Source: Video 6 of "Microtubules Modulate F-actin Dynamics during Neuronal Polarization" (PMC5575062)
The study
The authors film cultured rodent neurons about a day after plating, while they are choosing which neurite becomes the axon, and test whether microtubules and filamentous actin (F-actin) influence each other in growth cones.

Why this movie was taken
It belongs to the drug experiments, in which microtubules are perturbed and the same cell is filmed before and after. A rat hippocampal neuron at stage 2 (several neurites, no axon yet) expresses EB3-mCherry, which marks the plus-ends of growing microtubules, and Lifeact-GFP, which labels F-actin. The drug is nocodazole (7 µM), which destabilises microtubules. Display is inverted greyscale: darker means more signal. The first segment is labelled "Before nocodazole, EB3-mCherry"; later segments may show the other marker or later sessions, so follow any printed labels; which marker the unlabelled last frame shows is unsure. Epi-fluorescence, 60x objective. Each session lasted 5 min at one image every 2 s: before the drug, then about 20, 95 and 120 min after it. Playback therefore jumps between sessions, and frames may be duplicated. No scale bar is seen in the frames supplied.

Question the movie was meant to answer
Do the EB3 signal, F-actin movement in growth cones, or the cell's shape differ before and after nocodazole, and if so how and where?

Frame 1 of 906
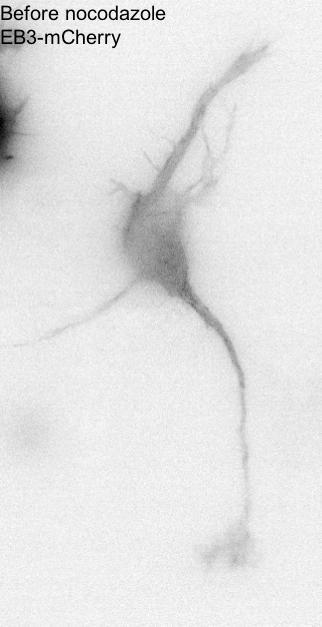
This young hippocampal neuron is still unpolarised: several neurites extend from one cell body, and none is yet committed as the axon. Microtubules fill each neurite, supporting its shaft and carrying cargo, while at the tip the growth cone pushes its membrane forward with F-actin. EB3 binds the GTP-tubulin cap of a growing microtubule and leaves as that cap hydrolyses, so in living neurons it forms comets that mark polymerising ends; unbound EB3 stays dissolved in the cytoplasm. Nocodazole binds tubulin and blocks its assembly, so comets should be lost if the drug works. The experiment then asks whether F-actin movement in growth cones and the cell's shape depend on those growing microtubules.

Before the drug, the neuron keeps an extended form, with a thick neurite on one side of the soma, a long one opposite that ends in a spread growth cone, a thinner third, and short branched processes. EB3 is strongest in the soma and the proximal shafts and faint in the spread growth cone, though thickness adds to this widefield signal. Small dense streaks in the shafts and soma are probably comets, but one still image cannot show that they move. This is the baseline for growth and shape.

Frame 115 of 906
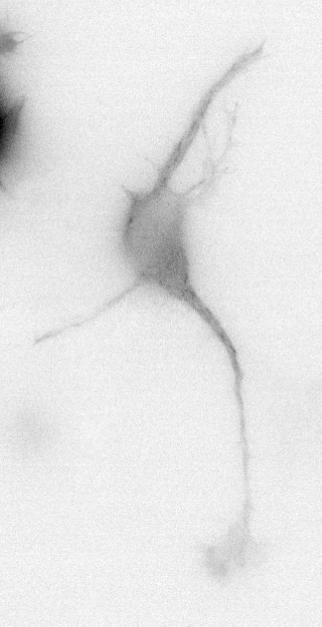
Before the drug, as this still appears to be the first session, the neuron sends growing microtubules out along its neurites. EB3 comets run mostly away from the soma, at similar speeds in the long, thick and thin neurites, and only a few in the thick neurite run back. Most growing plus-ends therefore point outward. In other stage 2 neurons microtubule orientation is mixed, yet comets are also mostly outward (PMC12718633). New comets keep appearing at the neurite bases and along the soma edge, so ends that stop growing are replaced.

The neurites remodel unequally, as expected of a cell that has not chosen its axon. The thin neurite withdraws its faint tip toward the soma during about the first two minutes and then holds. Its tip becomes denser as comets keep arriving there, though gathered cytoplasm probably adds to it. The thick neurite narrows near its end, while the long neurite keeps its length and its growth cone repeatedly changes outline with little net advance. That reshaping is probably driven by F-actin, which this marker does not show. Modest retraction and growth cone reshaping therefore occur without nocodazole, so later changes must exceed this baseline before the drug is credited.

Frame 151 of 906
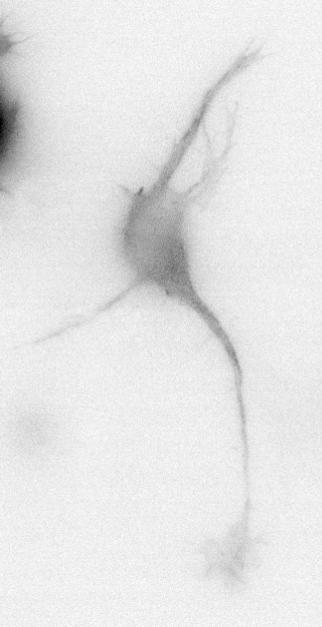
The neuron's tips are exploring rather than committing, and the thin neurite now partly reverses its earlier withdrawal: its dense tip thins out, and a faint, fine process reaches farther from the soma by the end. The thick neurite's narrow end splays into several fine projections, while the long neurite's growth cone changes from a lobed patch to a spikier outline without clear advance. The projections look like filopodia, so F-actin bundles probably drive them, with EB3 outlining them only as dissolved protein in the cytoplasm.

EB3 comets continue to run outward along the shafts, so microtubule growth does not pause while the tips change. A particularly dense streak travels along the soma's edge to its shoulder and then farther out, beside a short spine-like process. Its steady movement fits one or more microtubules growing outward along the cell edge better than a stationary fold of membrane. Baseline remodelling is therefore reversible, so a later retraction would need to be larger or more lasting to implicate nocodazole.

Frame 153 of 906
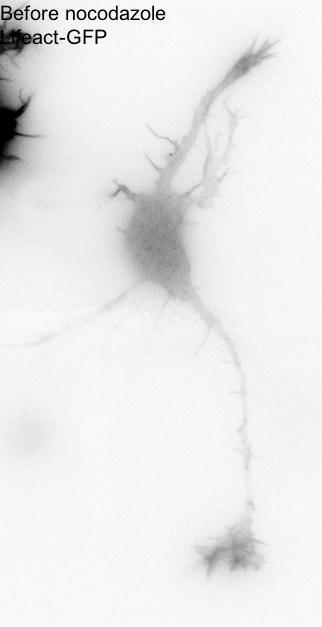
The neuron's F-actin is now the subject: the label changes to Lifeact-GFP, still before nocodazole, so the sudden difference is a change of marker, not a response. F-actin is concentrated where the cell explores. It fills the long neurite's growth cone with dense, spiky patches and forms finger-like bundles at the thick neurite's tip, while the shafts, where EB3 comets ran, stay pale. The even soma signal is probably unbound Lifeact in a thick cell body. This complementary layout, with microtubules growing along the shafts and actin assembled at the tips, supports the earlier guess that F-actin bundles build the tip projections.

Lifeact also outlines fine filopodia along the shafts and soma that EB3 barely showed. The forked process at the soma's shoulder and the neighbouring cell's filopodia have the outlines they had in the very first EB3 view, so time has rewound to the start of the same session. Shape differences across this cut should therefore not be read as growth, and the forked process belongs several minutes before the dense EB3 streak seen at that shoulder.

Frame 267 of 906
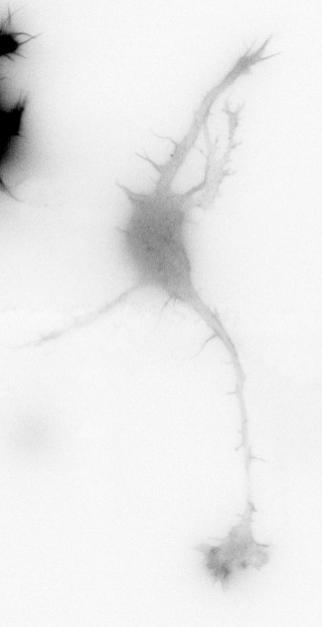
Still before nocodazole, the neuron keeps reorganising F-actin at its edges while its overall layout holds. In the long neurite's growth cone, F-actin streaks and bundles repeatedly move from the margin in toward the neck, the retrograde flow expected when actin assembles at the leading edge and is drawn inward. Meanwhile spiky bundles give way to a broader veil, and F-actin then gathers along the side farther from the neck, leaving the neck side paler. The cone barely advances, so assembly at the margin and inward flow are probably nearly balanced. The thick neurite's tip loses much of its dense F-actin and slims, yet keeps filopodia. At the soma's shoulder, the branched process quickly simplifies to a pointed spike and stays that way.

The thin neurite withdraws slightly, its tip thickening late, just as in the EB3 sequence, because both markers record the same few minutes. Comets were arriving at that tip as it thickened; Lifeact also rises there, so gathered cytoplasm remains likely, though local F-actin may contribute. Actin can therefore shift between regions within minutes without drug, so a nocodazole effect must exceed this turnover.

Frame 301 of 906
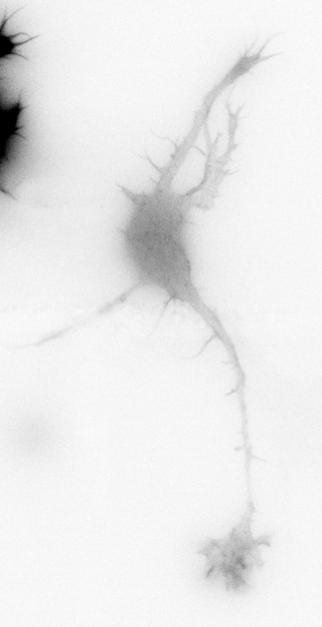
Still apparently without drug, the neuron moves its site of F-actin assembly within the long neurite's growth cone in about a minute. The thin lobe on one side collapses in the first half of the interval, while the opposite side sends out a long lateral projection that later shortens. Over the same period the dense F-actin leaves that side for the middle of the cone's front, then breaks into smaller spots as spiky bundles spread around the margin. Local disassembly with new assembly nearby probably explains this, although myosin-driven flow could also carry filaments. The cone's neck stays in place, so this is exploration rather than advance.

Elsewhere, change is modest: the thick neurite's tip regains some F-actin behind its filopodia, and a filopodium under the soma lengthens. The thin neurite keeps its reach. By frame count this is probably the end of the baseline, leaving a highly mobile actin cone as the reference for nocodazole.

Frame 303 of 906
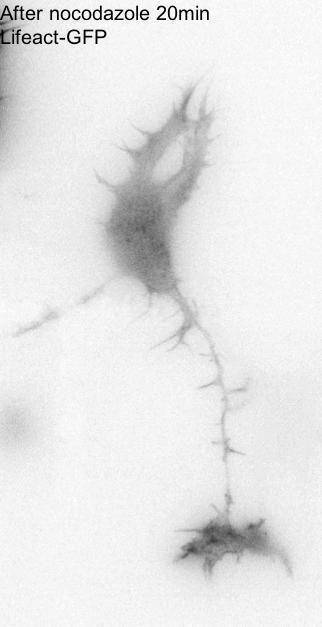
Twenty minutes into nocodazole, the neuron has redistributed its form and F-actin beyond the baseline changes. The thick neurite is much shorter and broader, and the branched process beside it has thickened at its base, while the long neurite keeps most of its length but narrows near the soma. More side filopodia project from its shaft. The thin neurite persists, faint and uneven. Microtubule loss probably removes support from the shafts and lets actomyosin shorten or thin them. In other cells, depolymerisation also releases GEF-H1, which activates RhoA and contractility.

The long neurite's growth cone does not collapse: it spreads sideways and is now denser in F-actin than the soma, where the two were similar before. That contrast within one image points to real actin enrichment, though display scaling may exaggerate it. The gap between sessions hides the order of events, and EB3 must still confirm microtubule loss.

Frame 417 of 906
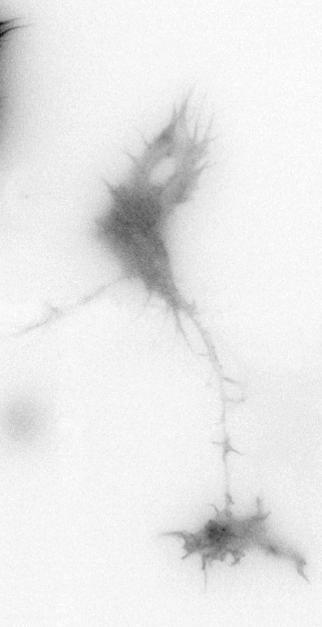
Under nocodazole, the neuron keeps drawing in the end opposite its long neurite. The thick neurite and neighbouring branch shorten toward the soma, and the gap between them shrinks steadily to about a third of its area. Meanwhile the soma's rounded base becomes a cone tapering into the long neurite, whose growth cone neck stays in place. The thin neurite keeps its reach, but F-actin gathered near its tip slides inward and its root straightens. Probably actomyosin tension is pulling the cell body between anchored neurites as microtubule support weakens; EB3 has yet to show that loss.

The long neurite's growth cone continues to reorganise F-actin, so its motility survives the treatment. Dense bundles at the margins strengthen, travel inward and disperse, leaving F-actin concentrated near the neck. This retrograde flow persists at roughly two-thirds of its baseline speed, so the central build-up probably comes at least partly from inward delivery, with local assembly also possible. The paler opposite lobe first curls, then extends a stout arm outward. Baseline cones also shifted actin and sent out lateral projections, so the sustained shape change is what most clearly exceeds that reference.

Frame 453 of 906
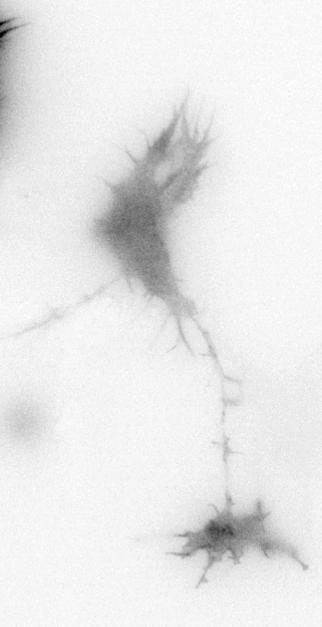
Late in the 20-minute nocodazole session, the neuron is shifting cell-body contents toward its long neurite rather than shortening further at the opposite end. The soma's tapered side fills out steadily, its densest zone becomes more even, and its edge advances over the thin neurite's root. The thick neurite and branch hold their reach, while the gap between them shrinks to a slit, with Lifeact stronger along one margin. Cortical actomyosin could be squeezing cytoplasm toward the long neurite as lamella closes the gap, though soma spreading or a change in thickness could look similar.

The long neurite's growth cone stays anchored and motile, with F-actin still concentrated near its neck. The curled processes on one lobe become straighter spikes, a filopodium beside them thickens and tilts, and the stout arm slims into a tapered process. Actin assembly and turnover therefore continue under the drug without growth cone advance or collapse.

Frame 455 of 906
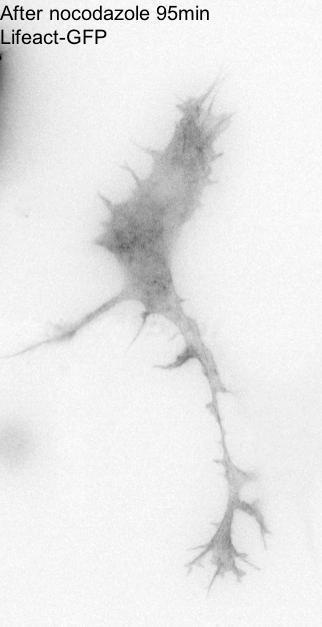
After 95 minutes in nocodazole, the neuron has not gone on retracting but has reorganised. The thick neurite and its neighbouring branch now form one broad, filopodia-edged process, with the slit between them gone, probably filled by lamella. The long neurite's tip reaches about as far as before, while its proximal shaft and the thin neurite's root have thickened. This weakens the earlier idea that losing microtubule support would steadily thin the shafts.

The long neurite's growth cone has changed most. Its wide sheet and dense central F-actin are gone, leaving a narrow cone with streaks running along its axis and splayed fingers, plus a side branch that may derive from an old lobe. The cone no longer outshines the soma, so the 20-minute enrichment was transient. F-actin has probably been rearranged from a sheet into lengthwise bundles, perhaps aligned by tension, though sharper focus could help reveal them. The 75-minute gap hides the route, and EB3 must still show whether microtubules remain suppressed.

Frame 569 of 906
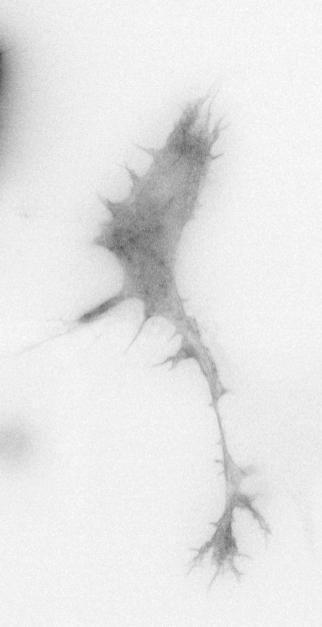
Ninety-five minutes into nocodazole, the neuron pulls in its thin neurite while the long one stays anchored. Within about two and a half minutes the shaft's outer part thins to a faint strand, probably a retraction fibre still stuck to the substrate. Its contents, including a compact F-actin patch that slides inward, draw toward the soma into a short, blunt rod, whose outer end then holds for the rest of the interval. Lifeact in that rod rises mainly in the middle of the interval and ends denser than most of the much thicker soma, so F-actin is probably concentrating there, not just cytoplasm. Actomyosin contraction with too few microtubules to resist it would fit, but this neurite also withdrew reversibly before the drug.

F-actin also gathers early into a patch behind the filopodia of the broad process opposite, whose tip draws back slightly. The long neurite's growth cone holds its position and splayed form; its fingers keep changing, F-actin still flows inward, again more slowly than before the drug, and its core becomes somewhat denser by the end. The neuron therefore still remodels actin locally, without a general collapse.

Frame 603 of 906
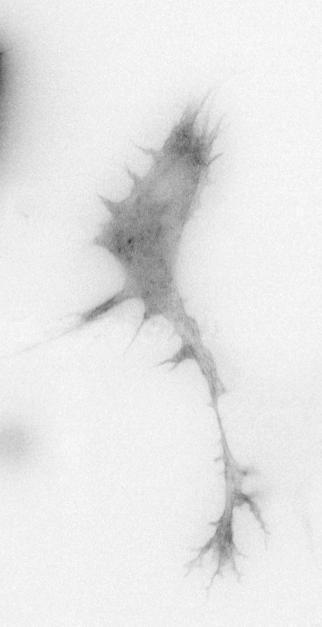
The neuron, still about 95 minutes into nocodazole, now holds its overall shape while rearranging F-actin inside it. In the broad process, the F-actin patch behind the filopodia condenses, and in the second half of the interval it extends along one margin. The web between the front filopodia draws back slightly, leaving them more exposed. Actomyosin pulling in the veil could cause both changes, but local assembly could also build the patch.

A compact Lifeact spot strengthens early in the soma and then stays in place for about a minute, joined by fainter neighbours. It is probably a local actin focus: in other young hippocampal neurons, F-actin puncta cluster near the centrosome (PMC6893363). An actin-coated vesicle or reporter aggregate remains possible.

The thin neurite's withdrawal slows but does not stop: the outer end of its rod creeps a little closer to the soma while the trailing strand persists, so tension probably still acts along it. The long neurite's growth cone stays anchored, its fingers shifting without advance. Actin turnover thus continues although the shape is nearly stable.

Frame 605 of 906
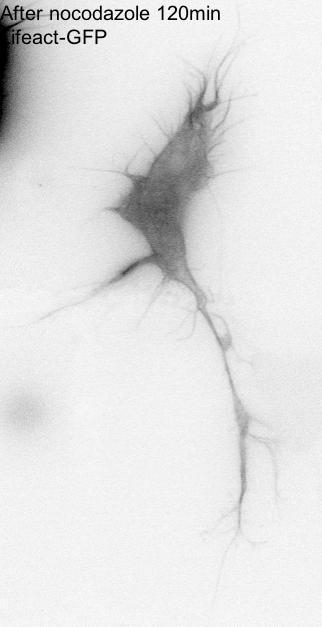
After 120 minutes in nocodazole, the neuron has exchanged much of its sheet-like edge for long, fine processes. The broad process is now narrower and ends in long, curving F-actin bundles with dense roots, and thin filaments fringe the soma. On the long neurite, the small webbed side process near the soma seems to have given way to curled threads. Veil probably withdrew around stable bundles, leaving filopodia or retraction fibres, but actin assembly could also have lengthened them; the 25-minute gap hides which.

The long neurite keeps roughly its reach, yet its proximal shaft has slimmed and its splayed growth cone is reduced to a thin tip with a few wispy branches. The thickening at 95 minutes was therefore transient, so shaft thinning without microtubule support is plausible again. The soma looks narrower and denser, perhaps because it is thicker, though display scaling could contribute. The thin neurite keeps its F-actin-rich rod and trailing strand, while the soma's actin focus is no longer evident. EB3 must still show the microtubule state.

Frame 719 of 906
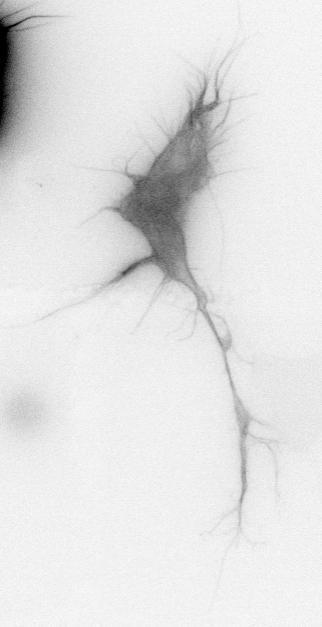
The neuron has nearly stopped remodelling at 120 minutes in nocodazole. Over almost four minutes the soma keeps its outline, the curled F-actin bundles of the broad process keep their bends, and the long neurite's thin tip neither advances nor retracts. The thin neurite's rod and trailing strand also stay put. No inward F-actin flow can be seen at the long neurite's tip. Before the drug, the growth cone shifted its actin within about a minute, and its fingers still moved at 95 minutes, so this stillness is a real change in behaviour.

The persistent fine processes now look more like retraction fibres or stable bundles than exploring filopodia, supporting the idea that veil withdrew around them. With little lamella left, there is probably less room for protrusion or flow, but filaments could still be turning over inside a fixed shape. A neighbouring cell's visible filopodia hardly move either, although they moved before the drug, so a shared cause is possible: prolonged drug exposure or declining health. Repeated imaging alone is a weaker explanation, because a neuron filmed three times in the same study's taxol movie was still motile at 4 h. EB3 must still report the microtubules.

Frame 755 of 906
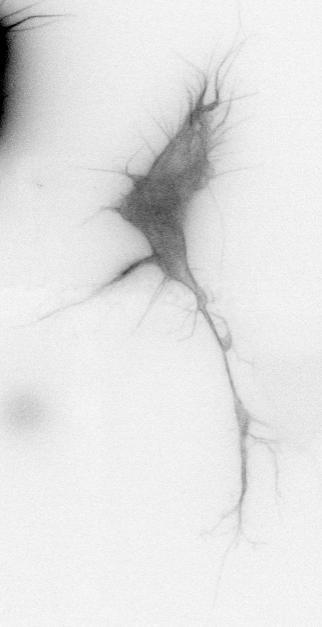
The neuron shows no clear remodelling over this last minute or so, extending the stillness already seen at 120 minutes in nocodazole. The soma, the broad process with its curled bundles, and the long neurite's thin tip all keep their form, and no new veil spreads between the fine processes. Lifeact stays dense in the thin neurite's rod, so F-actin is still present there; what the cell has lost is visible protrusion and retraction, not its filaments.

The curled processes are not pulled straight, so they probably carry little tension or adhere along their length, whereas the thin neurite's straighter trailing strand may still be taut. The cell may therefore have settled into a balance between adhesion and weak contraction, although slow turnover inside fixed bundles would look the same. By frame count this probably ends the 120-minute Lifeact sequence, with the microtubule state still untested by EB3.

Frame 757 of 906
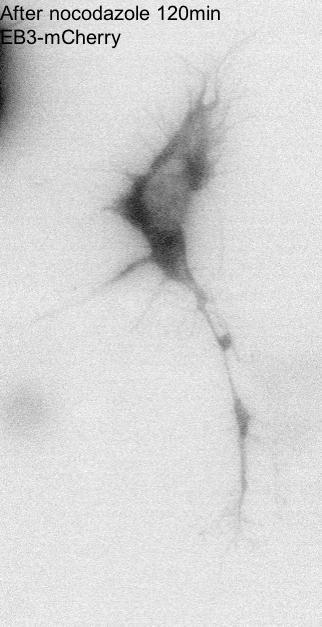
The neuron's EB3 now looks like protein dissolved in cytoplasm rather than bound to growing microtubule ends, the first direct hint that nocodazole has suppressed polymerisation. The label switches to EB3-mCherry at 120 minutes, so the new pattern is a change of marker, while the cell's shape is essentially unchanged. EB3 is smooth and dense around a paler oval, probably the nucleus, and the short streaks seen before the drug are not evident in the soma or shafts. One noisy still cannot prove comets are absent; the following frames must show whether any move.

The long neurite is thin and faint between two EB3-rich swellings, as if cytoplasm has collected in varicosities where the shaft lost microtubule support, although local EB3 binding is possible. The thin neurite's rod is paler than the soma here but was denser with Lifeact, so F-actin is truly enriched there, not just cytoplasm. The fine processes carry little EB3, fitting actin-based structures.

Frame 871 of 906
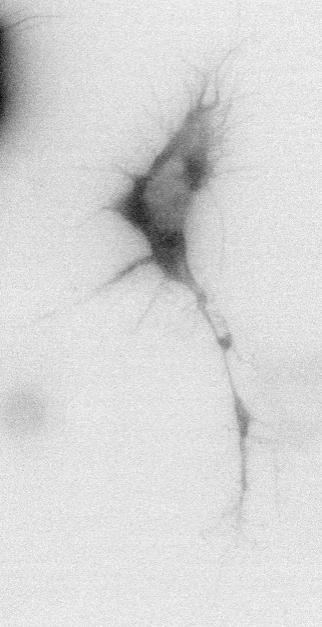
The neuron shows no sign of resumed microtubule growth at 120 minutes in nocodazole. Over nearly four minutes EB3 stays smooth in the soma and shafts, and nothing travels along the long neurite or the broad process, where comets streamed outward before the drug. Comets at even a third of their baseline contrast should have stood out in the long neurite, so the earlier hint that polymerisation is suppressed is now well supported, though very faint or rare ones could be missed. The denser zones around the nucleus and at the long neurite's root keep their places, so they are probably thick cytoplasm rather than moving plus-ends.

EB3 reports only growing ends, so drug-resistant stable microtubules may remain and, with adhesion, could help keep the long neurite extended. Its two swellings stay put, which fits cytoplasm held in fixed varicosities rather than travelling cargo. The unchanged shape repeats the Lifeact stillness, but probably from the same session, so it is not independent evidence. When comets were lost remains unknown.

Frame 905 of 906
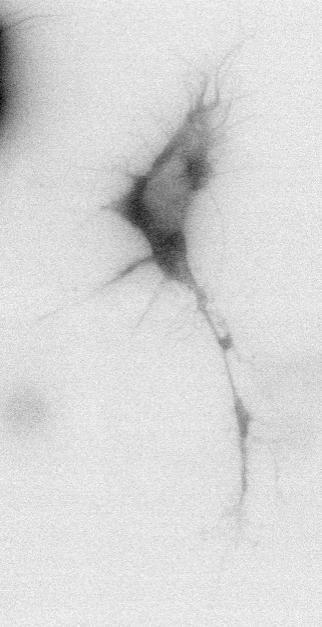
The neuron does not visibly change over this last minute or so at 120 minutes in nocodazole. EB3, which this unlabelled view still appears to show, stays smooth in the soma and shafts with no moving comets, and the dense cytoplasm around the nucleus and the long neurite's swellings stay in place. Continued absence of comets fits sustained block of microtubule growth, though rare or faint ones could be missed.

Across the sessions, the cell lost its outward-running EB3 comets, drew in the thick neurite, reshaped its soma and thinned the long neurite without losing most of its reach. F-actin was first rearranged in a still-motile growth cone, where inward flow continued at reduced speed at 20 and 95 minutes; by 120 minutes protrusion and visible flow had almost stopped. Microtubule loss probably contributed by weakening shaft support and disturbing actin organisation. But this movie shows EB3 only before and at 120 minutes, in one cell without an untreated control, so it cannot separate early microtubule loss from later decline.

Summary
In an unpolarised neuron, microtubules support neurite shafts and carry cargo, while F-actin builds and reshapes the tips. During the 5 min baseline, filmed in both markers over the same minutes, EB3 comets ran mostly outward along all three main neurites. F-actin in the long neurite's growth cone flowed inward and was redistributed within about a minute without net advance, and the thin neurite withdrew and partly recovered.

By about 20 min in nocodazole, the thick neurite had shortened and the soma was tapering toward the long neurite, whose growth cone stayed anchored, motile and F-actin-rich, with slower inward flow. By 95 min, the thick neurite and neighbouring branch formed one broad process, and the growth cone had become narrow, with splayed, still-moving fingers. The thin neurite drew its contents into an F-actin-rich rod within about two and a half minutes.

By 120 min, long fine processes had replaced much of the sheet-like edge, the long neurite was thin with swellings, and visible remodelling had nearly stopped. EB3 was smooth, without comets. Microtubule loss probably weakened shafts and disturbed actin organisation.

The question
Largely answered for this cell. EB3 differs: comets stream outward in the shafts before the drug (frames 1–151), but none are seen at 120 min (frames 757–905), where even markedly weaker ones should have shown in the long neurite. F-actin in the long neurite's growth cone flows inward before the drug (frames 153–301) and at roughly two-thirds of that speed at 20 and 95 min (frames 303–603), while its arrangement changes; by 120 min (frames 605–755) the spread cone is gone and no flow or protrusion is seen. Shape clearly differs: the thick neurite shortens and broadens, the soma is reshaped and the long neurite ends up thinner, yet keeps most of its reach (frames 267, 303, 455, 719).

The movie does not show when EB3 comets were lost, and one cell without an untreated control cannot establish cause. The flow speeds are rough relative estimates from one growth cone whose shape changed between sessions.

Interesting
1. The neurites differ in resistance: the thick one shortens while the long one keeps most of its reach. The long neurite may hold more drug-resistant microtubules or adhere better. The difference is clear here, its cause a guess. Staining acetylated tubulin and adhesion proteins after matched imaging, across many cells, would test it.

2. The thin neurite's rod is about as dense as the soma with Lifeact but much paler with EB3 at 120 min, so F-actin enrichment there is fairly certain. F-actin slid inward along this neurite as it formed, so it may be a contractile bundle. Imaging myosin II, cutting the trailing strand with a laser, or adding blebbistatin would test this.

3. Inward actin flow slows early, but motility stops only long after shape first changes, and the long neurite gains two EB3-rich swellings. Actin may at first work without normal microtubule growth, then fail as transport or cell health declines. Repeated imaging alone is a weaker explanation, since a neuron filmed three times in the study's taxol movie stayed motile at 4 h. In similar neurons, 4 µM nocodazole for 2.5 h reduced labile microtubules and was described as non-lethal (PMC12718633), but the dose here is higher. Nocodazole washout, vehicle controls imaged equally, organelle tracking and a viability dye would separate these causes.

